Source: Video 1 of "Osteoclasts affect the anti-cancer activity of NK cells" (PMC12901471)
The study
The authors co-culture human osteoclasts, NK cells from the same donors, and spheres from the lung cancer line A549, to learn how the three affect one another. Osteoclasts are multinucleated cells grown from CD14+ blood monocytes with M-CSF and RANKL for 8-10 days. NK cells are purified from blood and stimulated with IL-15 for up to 7 days beforehand.

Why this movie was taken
To follow osteoclasts and NK cells together in real time. The file has no caption; the text cites one video, of osteoclasts plus NK cells without A549 cells, recorded for 72 h on a JuLI Br live-cell analyzer. Co-cultures were set up at 1:1. Single greyscale transmitted-light view, no fluorescent marker described. Red arrows are drawn on the first frame; what they mark is not explained. No clock or scale bar is visible in the frames supplied, and the frame interval is not stated.

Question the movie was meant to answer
What happens to the osteoclasts and NK cells when they are kept together, and when?

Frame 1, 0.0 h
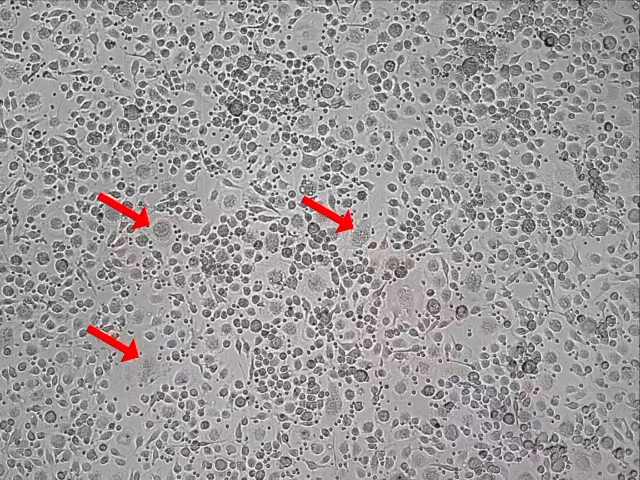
This culture pairs two blood-derived cell types from one donor. Monocytes driven by M-CSF and RANKL fuse into multinucleated osteoclasts, large adherent cells that resorb bone in the body. NK cells, primed here with IL-15, are small motile lymphocytes that weigh activating against inhibitory ligands on every cell they touch, then either move on or release perforin and granzymes. In other work, osteoclasts supply NK cells with cytokines such as IL-15, IL-12 and IL-18 and can drive their expansion, yet IL-15-activated NK cells can also kill osteoclasts. The movie can therefore test whether osteoclasts act as support, as target, or as both in sequence.

At the start the adherent layer looks largely intact. The arrows appear to pick out broad, thinly spread cells with granular centres, probably osteoclasts, though nuclei cannot be counted at this magnification. Many medium-sized round cells and tapered spindle cells lie among them, probably incompletely fused monocytes and precursors, so fusion is far from complete. The smallest compact round cells, scattered singly, are the likeliest NK cells, although without a marker some could be debris or other small cells. They are not conspicuously massed on the arrowed cells. The existing clumps include many larger cells, so they cannot be read as NK expansion.

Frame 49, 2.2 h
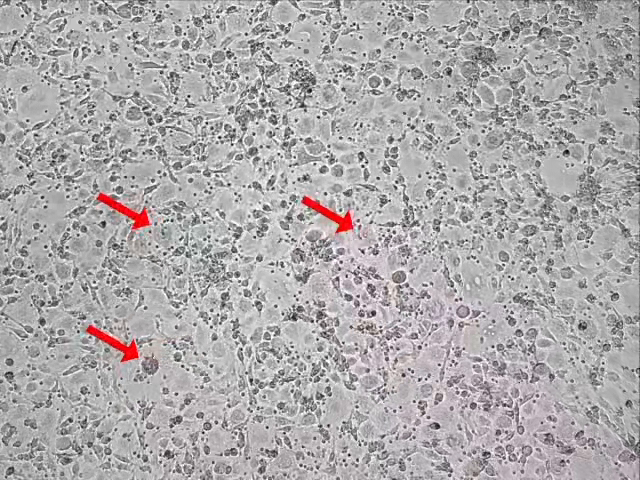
The culture is reorganising as a whole, mostly between about 0.7 and 1.5 h. Many smooth, round, medium-sized cells become angular or flattened, and broad, pale, spread cells stand out more among them. Probably many precursors are settling onto the dish and extending their edges through actin-driven spreading. This weakens the idea that their initial roundness only marked incomplete fusion. A small focus shift may exaggerate the pale cells but would not create the new angular outlines.

The small round cells, probably NK cells, now sit in more tight, dark groups against larger cells, as expected if they are forming contacts. Contact alone does not show killing.

The osteoclast-like cell at the lower-left arrow is the first to fail. It thins until its granular centre is barely visible by about 1.8 h, and only one small round cell lies on it. Then, in under ten minutes, it becomes a ragged granular body at 2.0 h and a compact, round, dark one by 2.2 h, leaving bare space where its sheet had been. So fast a change in place, with threads still running to the dish, fits a cell losing its adhesions and pulling in its cytoplasm better than another cell moving in. NK attack or spontaneous death could trigger it; the frames do not say which. Widespread osteoclast lysis is not evident.

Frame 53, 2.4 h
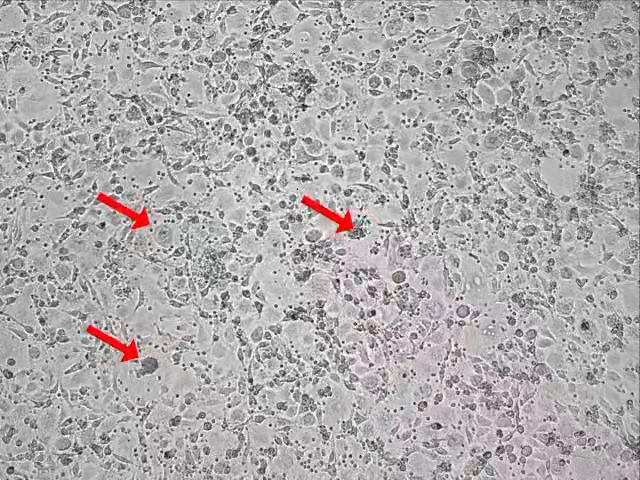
A second arrowed site now changes, probably by the same kind of collapse. At the middle arrow the cell is still a pale, spread area with a few small cells at 2.2 h, a granular body at 2.3 h and a dark, ragged cluster by 2.4 h, with a cell-free patch just below it. An osteoclast losing its adhesions and pulling in its thin margin would produce both. So would small cells, probably NK cells, gathering there, and the two can go together: contact first, then perforin and granzyme damage. Small round cells do lie along its upper edge before and during the change, but no lysis is resolved, so killing remains a guess.

The collapsed cell at the lower-left arrow stays in place and becomes denser, with a few small cells now against one side of it and open space still around it. To the right of the upper-left arrow, a speckled cluster has broadened, perhaps small cells accumulating on a larger one. Most of the adherent layer remains spread, so any osteoclast loss is still local.

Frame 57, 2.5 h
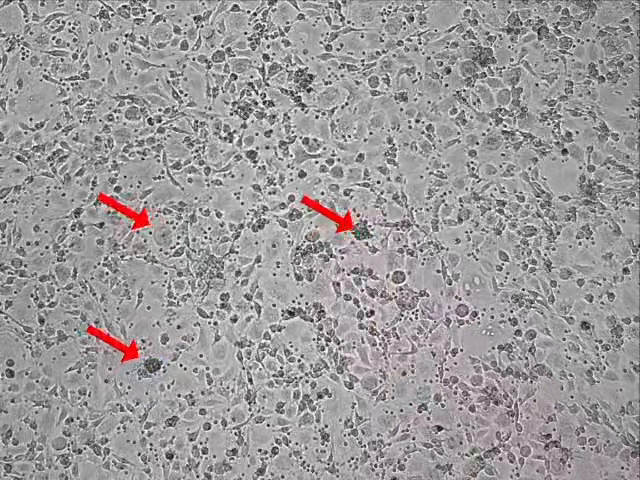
The collapsed cell at the lower-left arrow is holding together rather than breaking up. It darkens and its surface turns spiky and granular, as in a cell that has just torn free of its adhesions, but it keeps the size it had at 2.2 h. The paler, granular fringe on one side looks like small round cells, probably NK cells, gathering against it, though small blebs would look similar. These small cells collect after the collapse, so here they do not show what triggered it. The cluster at the middle arrow persists and tightens, so it was not a passing encounter.

Loss remains selective. The cell at the upper-left arrow stays flat, with its round centre still visible, and just below and left of the middle arrow small cells gather around a paler cell that keeps its outline. Contact therefore does not bring immediate collapse.

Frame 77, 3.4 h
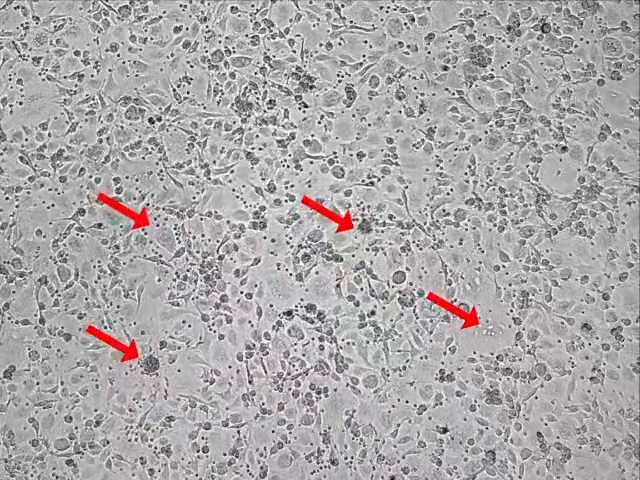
The collapsed cell at the lower-left arrow settles into a smooth, dark, rounded ball that stays in place and barely changes size, while small round cells, probably NK cells, cluster on one side and then thin out. A contracted, dying cell whose membrane still holds would do this. The cluster at the middle arrow follows a similar course, loosening and then drawing into a dark, rounded body by about 3.0 h, with specks nearby that may be small cells or fragments.

A newly added arrow marks bright, refractile vesicles in a smooth, pale expanse. They lie where a flat cell with a granular centre sat at the start and have been visible since about 1.6 h, so the arrow does not date their onset. Vacuoles in a very thinly spread osteoclast are therefore likelier than blebs left by a detached one.

Between 2.5 and about 3.0 h, small cells below the middle arrow redistribute and broad, flat cells become clearer; afterward the layer changes little. The flat cell at the upper-left arrow survives, with small round cells now lining its upper and right edges, so loss remains selective and NK killing remains unproven.

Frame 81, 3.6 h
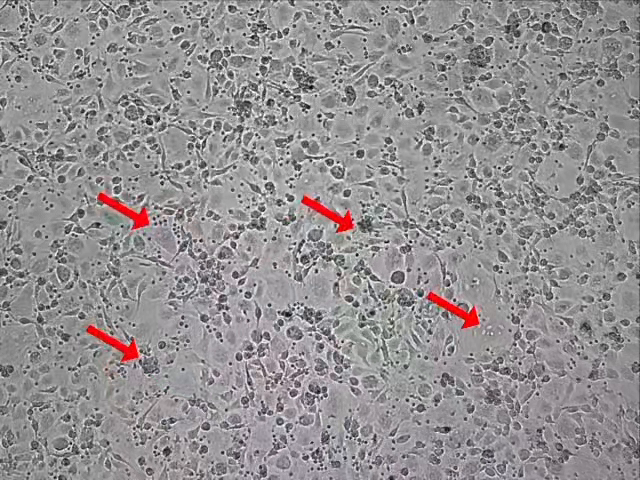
The collapsed cell at the lower-left arrow is starting to break up. It is still a round, dark ball at 3.5 h, but by 3.6 h it pales and becomes a lumpy cluster of several small rounded lobes. About an hour and a half after the cell contracted, this looks like late blebbing as its membrane fails, and it follows a long period of stable rounding. The small round cells beside it, perhaps NK cells, could be partly separating too, but they alone would not make the central body pale. The mass at the middle arrow also loosens but stays in place, so neither site shows clearance of a dead cell.

The flat cell at the upper-left arrow keeps its outline and granular centre even as small round cells, probably NK cells, line its upper and right edges. If they are touching it, contact has not yet triggered retraction. The refractile vesicles persist too, and the surrounding layer shows no wider loss.

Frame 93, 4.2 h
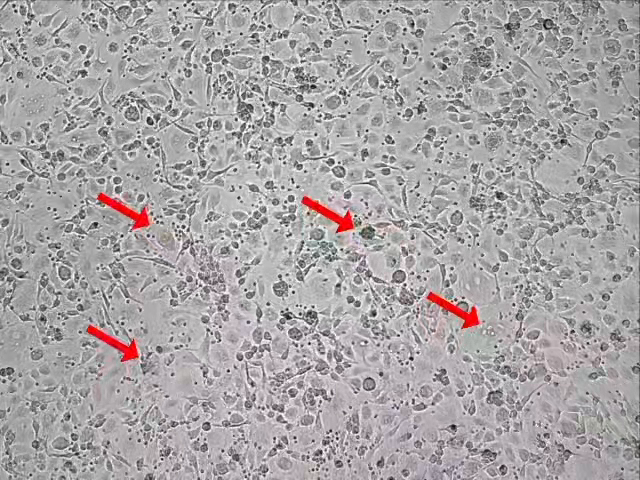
The two collapse sites now diverge. At the lower-left arrow the lumpy mass becomes ragged and pale and disperses, leaving a granular remnant among small round cells by 4.2 h. A contracted cell whose membrane has finally failed would do this, and neighbouring phagocytes may be removing pieces. The mass at the middle arrow instead goes from spiky to a dense, rounded body, as the lower-left cell did earlier, which suggests it is contracting and still intact.

Osteoclast loss is still not general. At the upper-left arrow a flat cell with a granular centre remains, although a row of about a dozen small round cells, probably NK cells, still lines its upper and right edges. They have been there since about 2.7 h, so whatever contact they make has not yet felled it. The refractile vesicles persist too.

Between 3.9 and 4.1 h, angular cells below the middle arrow give way to a flatter, sparser area. Precursors may have spread or moved away, but the simultaneous shift across the layer could partly reflect a video refresh.

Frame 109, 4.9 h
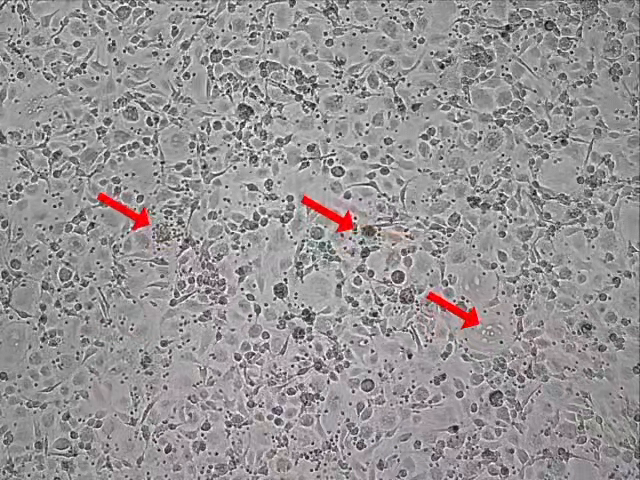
The osteoclast-like cell at the upper-left arrow, the one that had held out, now fails, and here the order of events is clearer than at the other sites. It stays flat with a smooth, granular centre through 4.8 h while small dark round cells, probably NK cells, crowd its upper and right edges, as they have for about two hours. By 4.9 h, within one step of under ten minutes, the whole cell has become a dark, speckled, contracted cluster. Long contact followed by sudden contraction fits NK killing, in which perforin and granzymes make the target retract and bleb, perhaps once damage from several contacts has added up. Spontaneous death beside bystander lymphocytes could look similar, and lysis is not resolved.

The lower-left arrow is gone by 4.8 h, yet a small dark clump with scattered specks remains there, so that site was not cleared. The middle mass persists, slightly more ragged, and so do the refractile vesicles. Most of the surrounding layer stays attached, so loss remains local.

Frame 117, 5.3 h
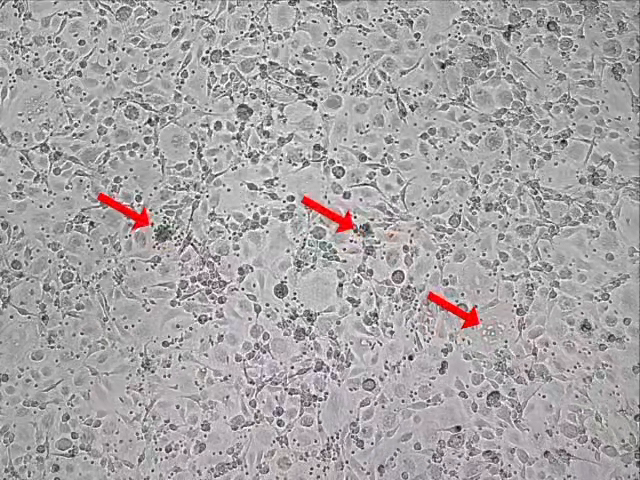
The cell at the upper-left arrow continues to contract, which strengthens the reading that it failed rather than being briefly covered by small cells. Its loose, speckled cluster darkens by 5.0 h, then draws into a dense, ragged knot by 5.3 h, and the flat granular centre does not return. An osteoclast losing adhesion and contracting after NK attack would follow this course. Small round cells, probably NK cells, still surround the knot and could add to the dark mass.

The mass at the middle arrow loses its rounded form between 5.0 and 5.3 h and becomes a smaller, lumpy group, as the lower-left cell did before it dispersed. It is probably a dying cell beginning to fragment, about three hours after it contracted, though clustered cells separating would look similar.

At the third arrow the refractile vesicles persist, but the curved margin around them becomes harder to follow after 5.0 h. The whole layer changes texture at about the same time, so a video refresh may contribute. A broad, pale cell below the middle arrow stays spread, so loss remains selective.

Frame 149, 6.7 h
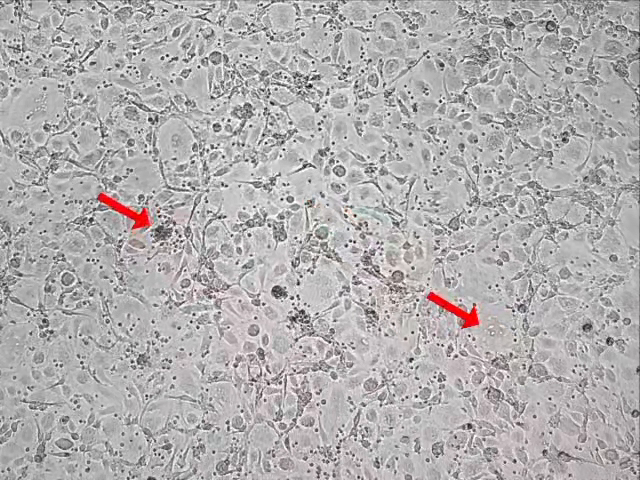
Breakdown and growth run side by side. The body at the middle arrow pales and comes apart between 5.4 and 5.8 h, leaving scattered small bodies before the arrow is removed, so this cell also contracted first and fragmented about three hours later. Some of the bodies may be NK cells dispersing.

The knot at the upper-left arrow persists, with small round cells, probably NK cells, massed around it. They may be recruited to a damaged target, or some may be apoptotic bodies. Beside the broad, pale cell near the centre, a round cell becomes darker and more granular, and a cluster below it gains a fringe of small dark bodies by 6.0 h, yet the pale cell itself stays spread.

A large oval cell above the upper-left arrow is gaining ground. It has been enlarging since about 3 h, gains a sharp margin, and shows a central group of rounded structures, probably nuclei, which makes it the clearest osteoclast in view. Spindle cells align along its edge, so it may be growing by spreading, by taking in precursors, or both; no fusion is resolved. The refractile vesicles persist without visible collapse.

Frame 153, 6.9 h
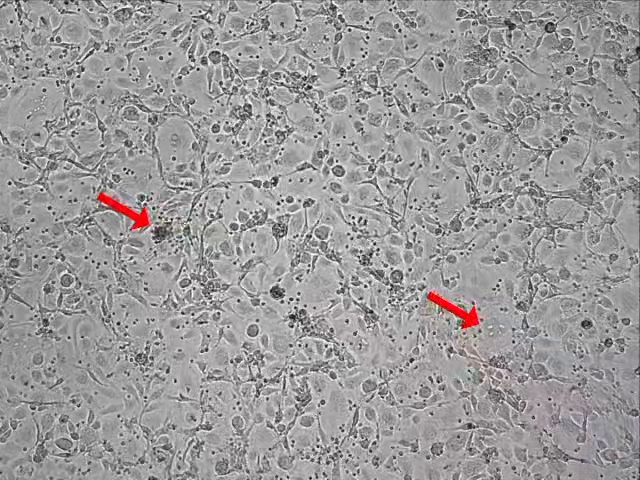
The culture stays in the mixed state of the last note: suspected damage remains at a few sites while most osteoclast-like cells stay attached. At the upper-left arrow the dark knot is slightly more compact and stays in place, and many small round cells, probably NK cells, remain around it, chiefly on its upper and right sides. Nothing suggests that they have moved off to new targets in this short step, and some could be apoptotic bodies.

Below the broad, pale cell near the centre, the dark cluster stretches into a longer, looser band, but the pale cell itself stays spread. Small cells gathered nearby have therefore not yet visibly brought it down.

Spindle cells toward the upper right form a more continuous strand along a broad, smooth cell, and the large oval cell above the upper-left arrow also keeps its margin. Precursors may be aligning there before fusion, but no fusion is visible. The refractile vesicles persist, so their host, if it is an osteoclast, shows no clear collapse.

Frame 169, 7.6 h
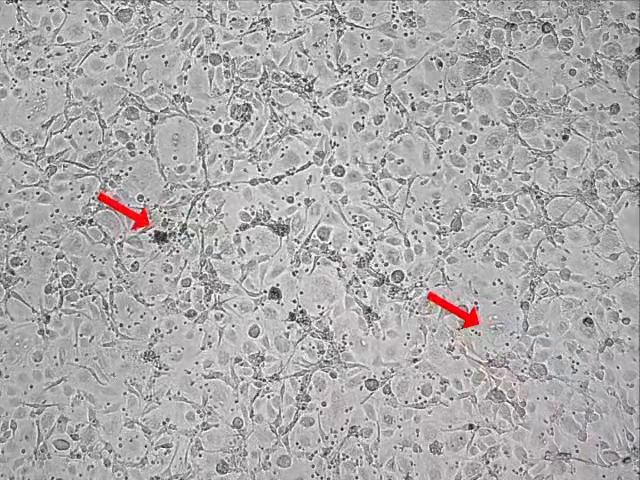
Several suspected damaged cells are now condensing in place, while the broad osteoclast-like cells around them stay attached. At the upper-left arrow, the knot goes from grainy to small and nearly solid by 7.6 h, and the dark round cell beside the broad, pale cell near the centre shrinks and becomes angular. Both fit late apoptotic shrinkage, whether started by NK granzymes or spontaneous, but neither is cleared.

Between them, a granular cell and the separate round cells beside it draw together by about 7.3 h, then tighten into one dark, elongated mass. NK cells packing onto a target would look like this, but so would precursors clumping. A broad cell directly below keeps its outline, so any attack remains selective.

Spindle cells above this mass link into a longer, continuous cord, and the large oval cell keeps its margin. Precursors are probably still adhering and aligning, though fusion is not visible. The refractile vesicles persist, giving no evidence of lysis there.

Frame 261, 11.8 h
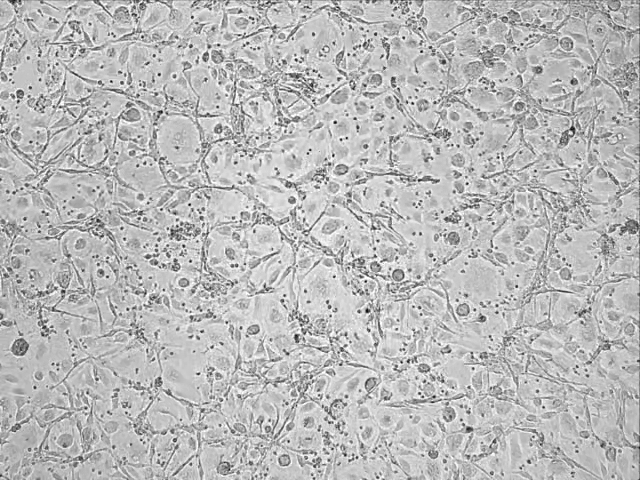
Breakdown is now wider and follows a repeated course: a thin, flat cell contracts within minutes into a dark, granular body, which hours later falls apart. At the right-hand arrow the refractile vesicles are still there at 8.0 h; by 8.2 h the cell is a granular body, dense by 9.0 h and in pieces by about 11.2 h. The vesicles therefore did belong to a very thin cell. Below the central pale cell, a tapered cell darkens and contracts among small round cells between about 9.2 and 9.7 h, then breaks up at 10.7 h beside a faint clear bubble. At the far left edge, another vesicle-bearing sheet contracts at 10.7 to 10.9 h into a dark body.

Older bodies give way too. The dark round cell beside the central pale cell falls apart at about 8.0 h, and the upper-left knot at 9.8 to 10.1 h, five hours after it contracted, leaving a cluster of small round bodies. Contraction followed by delayed rupture fits apoptosis that ends in membrane failure, perhaps begun by NK granzymes. The scattered bodies could be fragments or dispersing NK cells, so they do not show NK expansion.

The large oval cell and the central pale cell remain spread while spindle cells extend longer cords. The dark elongated mass from 7.6 h opens into such strands, favouring clumped precursors over an attacked target.

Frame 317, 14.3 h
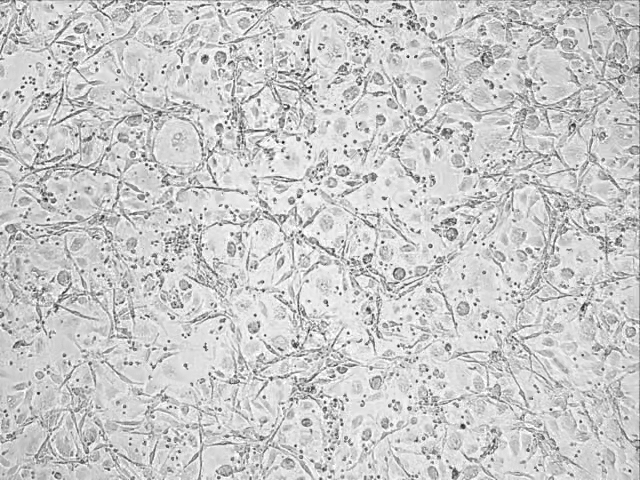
One cell now ruptures in plain view, while the largest osteoclast-like cells hold on. The dark body at the far left edge, contracted since about 10.9 h, sprouts rounded blebs at 12.1 h, then balloons into a large clear bubble by 12.4 h as its dark content shrinks to one side. The bubble fades by about 13.2 h, leaving a dark, crescent-shaped remnant that is still there at 14.3 h. That is how a dying cell's membrane swells and fails, so this death ends in lysis and its remains are not cleared. Few small round cells touch it, so NK cells are not shown as the trigger. The dark body at the right edge also breaks up, after about 13 h, into a group of small bodies.

The small round cells left of centre, where the upper-left knot came apart, stay clustered, tightening around 12.6 h and then loosening, which suits motile cells, perhaps NK cells, lingering over a dead target.

The large oval cell keeps a sharp margin and its knot of rounded structures, probably grouped nuclei. The central pale cell stays spread despite small dark bodies passing over it, and a similar broad cell stands out near the top. Survival of such cells among many small round cells argues against indiscriminate killing. The smooth lower-left area could be bare dish or a very thin osteoclast, so it cannot count as loss.

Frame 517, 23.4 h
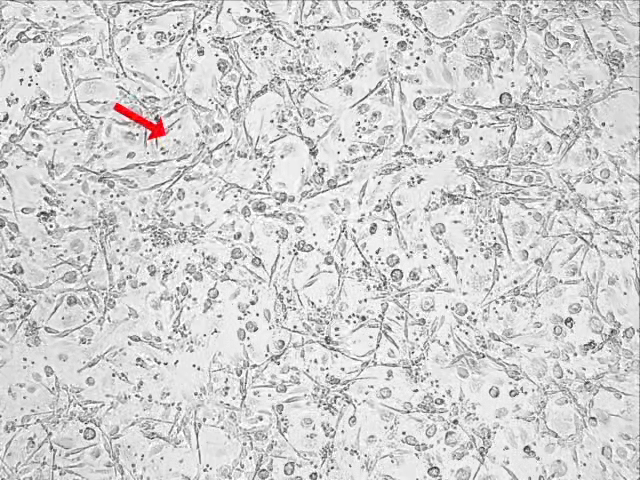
The largest osteoclast-like cells thin and lose definition, but they do not collapse. The large oval cell keeps its margin and nuclear knot to about 19 h, even when small dark cells sit directly over its centre. From about 20 h its edge softens, spindle cells crowd in, and the knot spreads into a broad, faint granular patch that shifts toward one side. At 23.4 h the new arrow points to this pale, granular sheet, with scattered small bodies beside it, so the cell is probably still there, only thinner. Extreme spreading, early failure or slow migration are all possible.

The central pale cell keeps its outline to about 20.4 h, then its edge blurs while a faint granular centre persists to about 23 h, perhaps early failure or spindle cells crossing it. The long cord above it breaks into shorter spindle cells from about 18.9 h, and medium round cells with dark rims become more common, suggesting weaker adhesion among precursors.

Two smooth, oval, sharply bounded areas lie right of the arrow by 23.4 h. One has held a faint central knot since about 20 h, as a thin osteoclast with grouped nuclei would; the other could be bare dish. Persistence with some turnover therefore fits better than uniform destruction.

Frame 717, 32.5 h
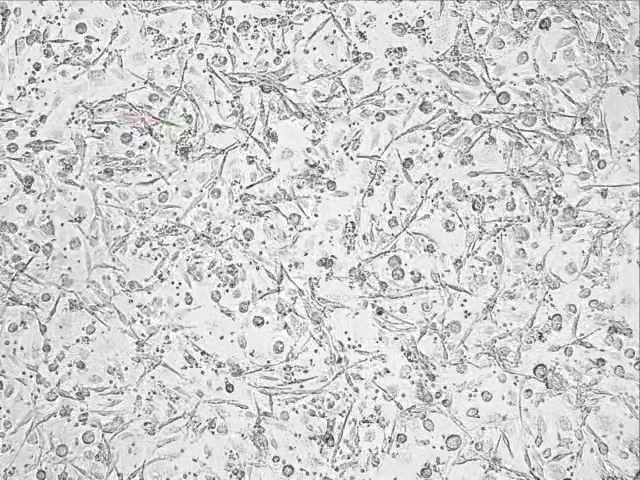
The large arrowed osteoclast now collapses, about a day after it became the clearest osteoclast in view. It remains a broad, thin sheet with a granular centre through 28.0 h, with small round cells, probably NK cells, gathering along its edges. Between about 28.3 and 28.8 h it pulls in to a rounded, granular cell with bare space around it. By 29.9 h that body breaks into a swarm of small dark granules and cells, and a dark, ragged clump lies at the site by 32.5 h. This is the same contraction and later break-up seen in the first hours, so long survival did not make this cell resistant. NK killing and spontaneous apoptosis remain possible triggers.

A neighbouring thin cell does not fail. In the lower of the two smooth oval areas right of the arrow, a faint central knot, probably grouped nuclei, persists in almost the same place to 32.5 h while spindle cells rearrange along its margin. The upper area is filled by spindle cells. These remain attached and motile, lining up in new bundles and curved tracks.

Near the centre, two or three medium round cells persist for hours beside small round cells, probably NK cells, without fragmenting. Rounding alone is therefore not death. Small cells remain scattered, with no clear sign of NK expansion.

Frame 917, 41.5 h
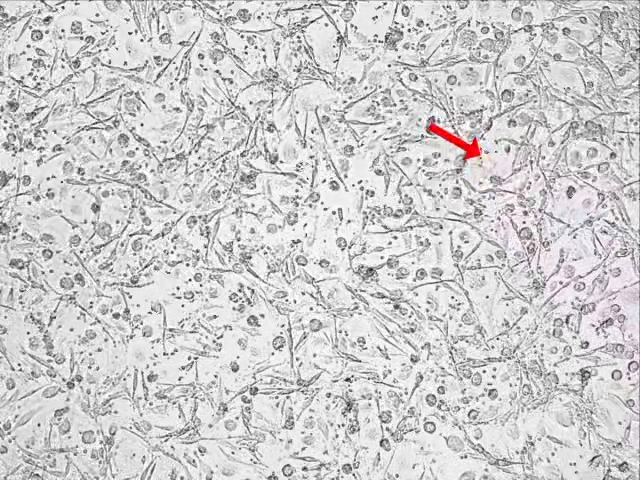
Osteoclast-like cells are still being gained, and some last. Just above and right of the centre, a large oval cell with a sharp margin and a finely granular interior becomes clear by about 35 h and holds its shape to 40.0 h, with small round cells, probably NK cells, moving over and beside it. It is probably a precursor or osteoclast that spread or fused late, though fusion is not visible. By 41.5 h, when an arrow marks it, its margin is blurred and medium round cells sit along its edge, but no dark knot has formed and a pale sheet with a faint interior remains. It is probably thinning rather than lost.

Other osteoclast-like cells persist. The thin cell above and slightly left of the centre still shows its faint central knot at 41.5 h, and in the upper right a smaller spread cell with a granular centre has kept its place since about 35 h.

The spindle cells stay attached and motile. Their long bundles, including the curved tracks below the centre, give way to shorter, separate cells in many orientations. Many medium round cells also remain intact, so killing, if it is occurring, is still selective. The small cells remain scattered, with no clear NK expansion.

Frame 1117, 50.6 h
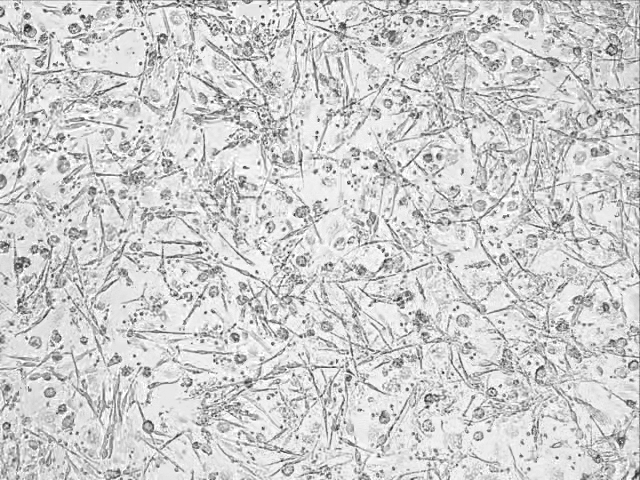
The culture is now dominated by attached spindle cells, while large osteoclast-like cells with clear outlines are scarce. The arrowed cell is lost slowly and in an unusual way. Its pale sheet and faint interior remain to about 45.7 h; from 46.5 h a smaller, darker, perforated sheet with rounded clear gaps stands there, granular small bodies gather along its upper edge, and by 49.0 h branched and spindle cells cross the site. An osteoclast tearing as its thin cytoplasm retracts would look like this, and so would macrophage-like cells spreading into the space it left. It never forms a dark ball, so the early type of collapse does not apply, and the cause is open.

Above and slightly left of the centre, the thin cell with the central knot appears to draw in to a compact, granular, rounded cell by about 47 h and stays intact to 50.6 h.

The spindle cells keep their adhesions and motility, and by 49.1–50.6 h many are long, slender and straight. They are probably unfused precursors or macrophage-like cells. In other work activated NK cells lyse osteoclasts more than monocytes (PMC4652983), which could explain their survival.

Near the centre two medium round cells hold their places from about 46 h. Small round cells, probably NK cells, remain scattered or grouped, without clear expansion or general lysis.

